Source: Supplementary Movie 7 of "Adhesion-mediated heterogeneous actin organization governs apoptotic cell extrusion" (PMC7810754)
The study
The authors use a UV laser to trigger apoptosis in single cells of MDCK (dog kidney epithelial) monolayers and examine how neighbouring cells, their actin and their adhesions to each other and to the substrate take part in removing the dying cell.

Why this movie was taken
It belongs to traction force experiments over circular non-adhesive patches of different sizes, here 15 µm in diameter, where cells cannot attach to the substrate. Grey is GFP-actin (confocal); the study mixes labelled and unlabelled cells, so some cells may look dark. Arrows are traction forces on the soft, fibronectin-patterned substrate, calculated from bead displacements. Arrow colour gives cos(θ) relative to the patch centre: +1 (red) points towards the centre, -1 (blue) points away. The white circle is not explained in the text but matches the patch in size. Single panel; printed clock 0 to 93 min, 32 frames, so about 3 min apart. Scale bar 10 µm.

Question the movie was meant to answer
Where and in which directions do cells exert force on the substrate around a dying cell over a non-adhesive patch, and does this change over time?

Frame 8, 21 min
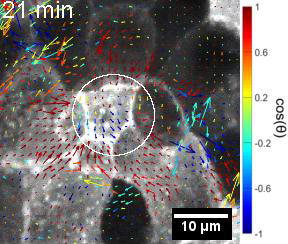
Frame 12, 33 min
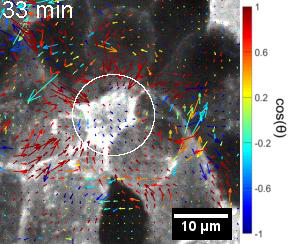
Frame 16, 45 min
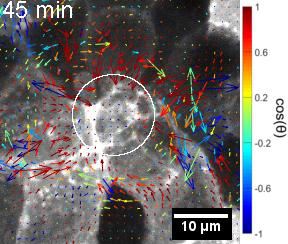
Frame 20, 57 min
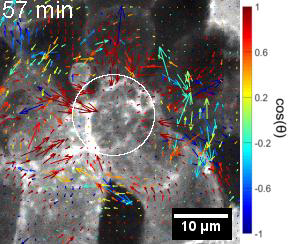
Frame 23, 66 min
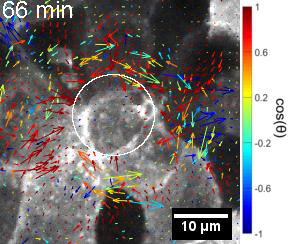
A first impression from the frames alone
The compacted dying cell loses its bright actin, re-expands and flips its border from concave to convex before a second ring forms. Frames: the bright, concave-sided, cornered profile of frames 8-13 becomes a dim, mottled, smooth and nearly circular profile by frames 17-23. The lower-right border, indented by a neighbour, reverses its curvature and moves outward. Inference: neighbours first push or are drawn in; later the interior pushes outward or the border carries line tension. Three readings compete: cortical relaxation and swelling (possibly towards secondary necrosis), the rounded body shifting through the confocal plane, or the bright body having already left the plane so that the dim disc is a basal remnant or fluid-filled space under the sheet. The last reading would change when extrusion is said to occur and what the later ring encloses.

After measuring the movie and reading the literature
Dying cell's site shrinks, reopens, then re-closes
In one movie of a laser-killed kidney cell over a small non-stick spot, the dying cell's outline first shrinks and brightens in actin, then dims and widens back towards the spot's edge before a second actin ring starts to close it; why it widens is untested.

What cannot be tested comes first. This movie has one cell, one focal view of unknown depth, no marker unique to the dying cell and only drawn force arrows. The cause of what follows is therefore inference.

A laser-killed MDCK cell sits over a 15 um disc to which cells cannot stick. Its outline first shrinks inside the disc and its actin brightens: median grey at the centre rises from 91 to 205 while a neighbour stays at 107-119. From 33-39 min it fades, reaching 116 by 66 min, without change in neighbour brightness or sharpness. Its outline widens again. With one tracer used throughout, area falls to 63 um2 and returns to 104-127 um2; a second tracer gives 46 and 86-103 um2. The right, lower-right and bottom borders all move outwards.

The claimed flip of the lower-right border from indented to bulging is visible by eye but weak and noisy when measured. That edge does not simply inflate: an outer arc appears beyond the old one, with bubble-like compartments between, and round bodies drift off at the upper left.

Arrows beneath the dying cell almost vanish between 33 and 36 min, as if the body had lost its hold on the substrate. Arrows around the patch become more numerous in the same frames, but so do arrows far away, so I do not claim a local rise in force; a processing change is possible.

The best-supported reading, at about even odds, is that the dying cell lets go and the neighbours' suspended front springs back towards its anchorage before a ring closes the site. The body rising out of the imaged plane explains the dimming equally well. Against reopening, the disc never becomes dark or empty. Swelling cannot be excluded.

The full sequence appears in 0 of 5 other movies. One, on a 30 um patch, shows a late fluctuating gap; the 10 um patch shows no sustained re-expansion. No second wild-type 15 um movie exists to test repetition.

The source paper reports reopening on 30 um patches but a plateau on 15 um. Fig. 6 averages over extrusions and Fig. 7 gives single closing rates, so neither could show a transient reopening. The Movie 7 caption omits it. Non-adherent gaps in HaCaT sheets also relax intermittently. What remains new is one example, on a smaller patch around a dying cell, of a known kind of behaviour.

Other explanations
1. Body leaves the imaged plane and the disc is a basal remnant or neighbour sheet (about 30% as sole cause; compatible with the leading reading). For: disc brightness equals neighbour cytoplasm, drawn traction under the cell vanishes, neighbours stay in focus. Against: mottled texture continues through f17-23 and the right and bottom borders move out over several frames. Needs z-stacks; the plane is not stated in the caption.
2. Cortical relaxation, blebbing or swelling of a still-present cell, possibly secondary necrosis (about 15%). For: brightness returns near its starting 91; bubbles at f14-18. Against: jump of the lower-right edge; no volume or permeability marker.
3. Display artefact, bleaching or drift producing the dimming and widening (below 5%): neighbours are stable. For the arrows alone an artefact is open: near and far arrows rise together at f13, so rescaling, noise or a changed bead reference is possible.

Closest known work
PMC7810754 (source, opened): same system; reopening reported on 30 um patches with falling force, and the dying cell detaching. Different: 15 um is called a plateau; no compaction, dimming and re-widening is described. PMC4309897 (opened at passages): gaps in HaCaT sheets over non-adhesive areas fluctuate, the purse-string 'relaxes intermittently', and blebbistatin opens partly closed gaps. Different: 100 um gaps, no dying cell. What is left as new: one transient re-widening of a dying cell's site on a 15 um patch, with its timing against actin loss. Kuipers et al. 2014 (named in the peer review file) was not found or opened and is only a lead.

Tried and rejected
My own earlier claim that traction around the patch rises at 36 min: withdrawn as a local effect, since far arrows rise equally. First area trace with a method switch: replaced. Bleaching, gain or global focus change: rejected. Dilution within the patch as full cause: rejected. Curvature series: too noisy to carry the flip. Fixed-threshold area: confounded by dimming.

